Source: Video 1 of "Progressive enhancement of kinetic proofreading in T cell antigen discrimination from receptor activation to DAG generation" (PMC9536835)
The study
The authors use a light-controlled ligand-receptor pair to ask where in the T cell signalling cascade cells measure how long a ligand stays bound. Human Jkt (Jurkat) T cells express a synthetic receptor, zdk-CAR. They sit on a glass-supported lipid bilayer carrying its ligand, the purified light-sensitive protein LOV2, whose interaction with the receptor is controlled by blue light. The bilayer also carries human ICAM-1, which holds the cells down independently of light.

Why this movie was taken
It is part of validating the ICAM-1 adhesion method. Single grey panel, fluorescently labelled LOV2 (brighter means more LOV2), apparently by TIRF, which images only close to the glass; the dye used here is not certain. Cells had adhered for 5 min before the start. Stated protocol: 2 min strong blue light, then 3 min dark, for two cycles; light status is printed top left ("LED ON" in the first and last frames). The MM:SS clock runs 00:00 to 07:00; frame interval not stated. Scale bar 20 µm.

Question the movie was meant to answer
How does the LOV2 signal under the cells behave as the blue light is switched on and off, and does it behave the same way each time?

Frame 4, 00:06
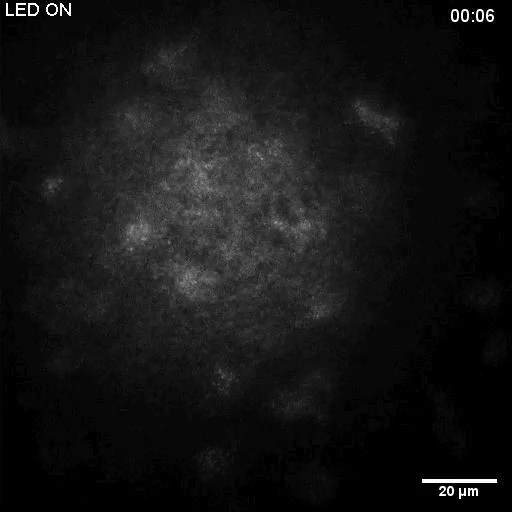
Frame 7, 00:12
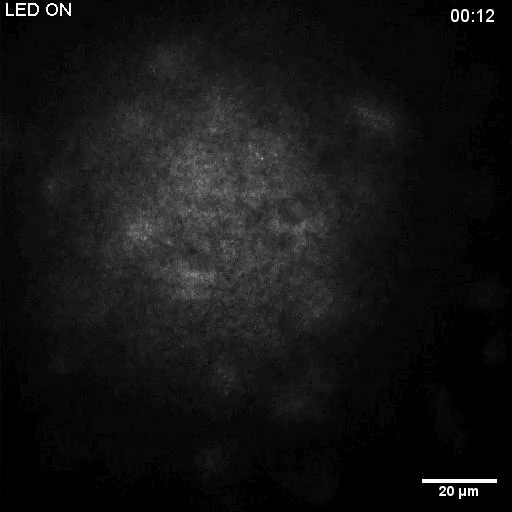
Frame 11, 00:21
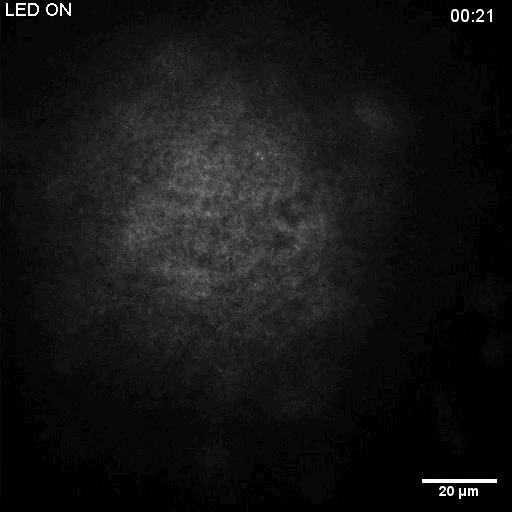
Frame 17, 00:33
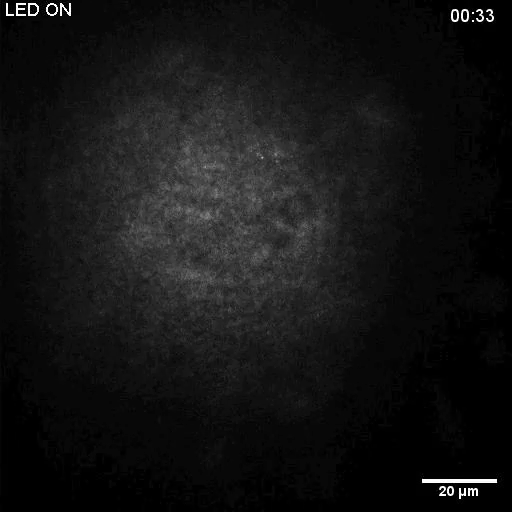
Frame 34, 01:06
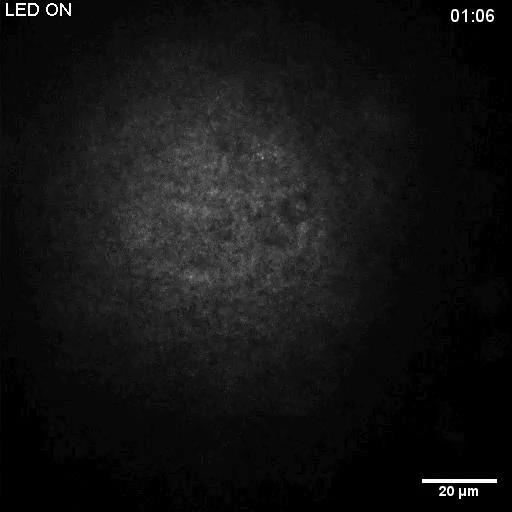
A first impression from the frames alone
Release and recapture follow different paths: smooth on the way down, granular on the way up. Seen: in light the grains vanish first, and with about a third of the excess left at 00:12 the contacts are smooth clouds. In darkness, at only about a quarter of the excess (02:48), the same contacts are clearly granular from their first appearance. Total bound ligand therefore does not set the texture. Inference: ligand freed from clusters may linger under the whole cell by weak rebinding or hindered diffusion. Recapture may start at receptor clusters that survive the light or re-form quickly. Persistent receptor clusters would be a cell-level memory of earlier engagement that the LOV2 signal hides during light. A simpler reading is that released ligand is just caught in transit while diffusing out.

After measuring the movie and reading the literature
Freed ligand drifts out smoothly, is recaptured in grains
When blue light breaks the bond, the glowing ligand briefly forms a smooth cloud under each T cell before drifting away, but in the dark it returns as grains from the start; simple unbinding and diffusion accounts for most of the outward path, while why the return is so grainy remains untested.

Three things limit this report. Receptors were never imaged, so the proposed receptor memory cannot be tested here. Zap70 and LAT, chosen as controls because they do not sit on the bilayer, also show loops of the same sense (8 of 8 cells; 5 of 5 usable), so a loop alone does not identify free ligand as the cause. And recapture is grainier than plain proportional scaling would give.

The observation itself holds. As blue light strips LOV2 from the receptors, contacts lose grain before brightness; in darkness both return together. At 30-50% of full excess, grain variance is 4.7 in either release but 14.6 in recovery, with recovery grainier in 12 and 13 of 13 contacts. Empty bilayer is unchanged. Two other LOV2 movies, one cell each, repeat the release half; none shows LOV2 recapture.

The release half is mostly ordinary transport. Unbinding takes seconds, crossing a grain less, leaving a whole contact longer. A simulation starting from the pre-light pattern, with no rebinding or memory and one fitted parameter set, gives the remaining brightness within 0.1 in 12 of 13 and 11 of 13 contacts, and remaining grain within 0.1 in 9 and 10 of 13. Fast diffusion beats slow in 25 of 26 contact-releases. The fit uses the same movie, diffusion is only loosely bounded, and in the all-contact fit late grain exceeds the prediction. In these respects the reader's simpler reading, ligand caught in transit, is supported; lingering by hindered diffusion is not needed.

The recapture half is less settled. Slow recovery should leave free ligand nearly even, making bound ligand granular from the start; that is inference. Beyond that, grain per unit brightness at 35-50% recovery exceeds its final value in 13 of 13 contacts (median 1.30-fold). Limiting the measure to pixels occupied early reduces this to 11 of 13 and 1.16-fold, so contact growth explains some of it. Grain positions before light correlate with those early in darkness in 10 of 10 contacts, but beat their own shifted null in only 6, exactly as in darkness alone. Something spatial may persist; receptor clusters, fixed close contacts, membrane folds or bilayer pattern are equally open.

The paper measures LOV2 spot loss (3.3 s) and states that rebinding depends on LOV2 relaxation and diffusion; its figures do not plot this loop. The nearest opened paper, PMC6488292, already describes free diffusion and trapping. What remains is a measured loop in 13 contacts of one movie and a weak, untested hint of persistent capture sites.

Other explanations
(1) Hindered diffusion or weak rebinding under the whole cell as a main cause: about 10%. Against: fast D is closer than slow in 25 of 26 contact-releases, and observed halo and late excess fall faster than simulated. For: a slow-release fraction of about 20% improves some fits and late grain persists in the all-contact set.
(2) Receptor clusters survive light and seed recapture: about 25% as an addition. For: grain pattern before light correlates positively with early dark pattern in 10/10 contacts, and beats the contact's own shifted null (95%) in 6/10; mean 0.18 against about -0.01, SD 0.03; extra early grain in 13/13, 11/13 in early core. Against: 4/10 contacts do not beat their null; darkness alone gives the same 6/10, so light has no detectable effect on the pattern either way; close-contact or ICAM sites, membrane folds or bilayer pattern would give the same. Receptors were not imaged.
(3) Cell-side dispersal: receptors spread while still carrying Zap70, so texture is lost first there too. About 20%. For: loops in Zap70 8/8 and LAT 5/5 usable cells at 20-45%. Against/uncontrolled: cytosolic signal, membrane apposition and a baseline that dips below zero.
(4) Noise, focus, bleaching, compression: under 5%. Empty discs flat; loop seen in both releases.

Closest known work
PMC6488292 (opened, passages only) is nearest: LOV2 diffuses freely, is trapped on binding zdk-CAR, accumulates in dark, disperses in light over repeated cycles; illuminated LOV2 is refractory to rebinding; ZAP70 is recruited to larger clusters of occupied CAR. Same mechanism. Left as new: only the measured texture-versus-amount loop and the extra grain early in recapture.
PMC9536835 (source, opened): measures loss of LOV2 spots, not recapture texture.
Search openings only, not opened: PMC8896763 (2D binding on bilayers), PMC6488296 (light-tuned soluble TCR ligand), PMC6033938 (TCR cooperativity after first binding), PMC6336795 (TCR/ZAP70 and LAT microcluster kinetics).

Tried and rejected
Noise/focus/bleaching: rejected by 54 empty discs with flat grain. Sharper first image as sole cause: rejected, since release 2 in mid-file repeats it. Slow diffusion: worse in 25 of 26 contact-releases and in refits. First simulation gave no output and was rerun smaller. First Zap70/LAT masks included moving edges; repeated on always-covered cores. Zap70 was meant as a loop-free control and failed as one. Grain memory tested per contact: weak, no different from darkness alone.

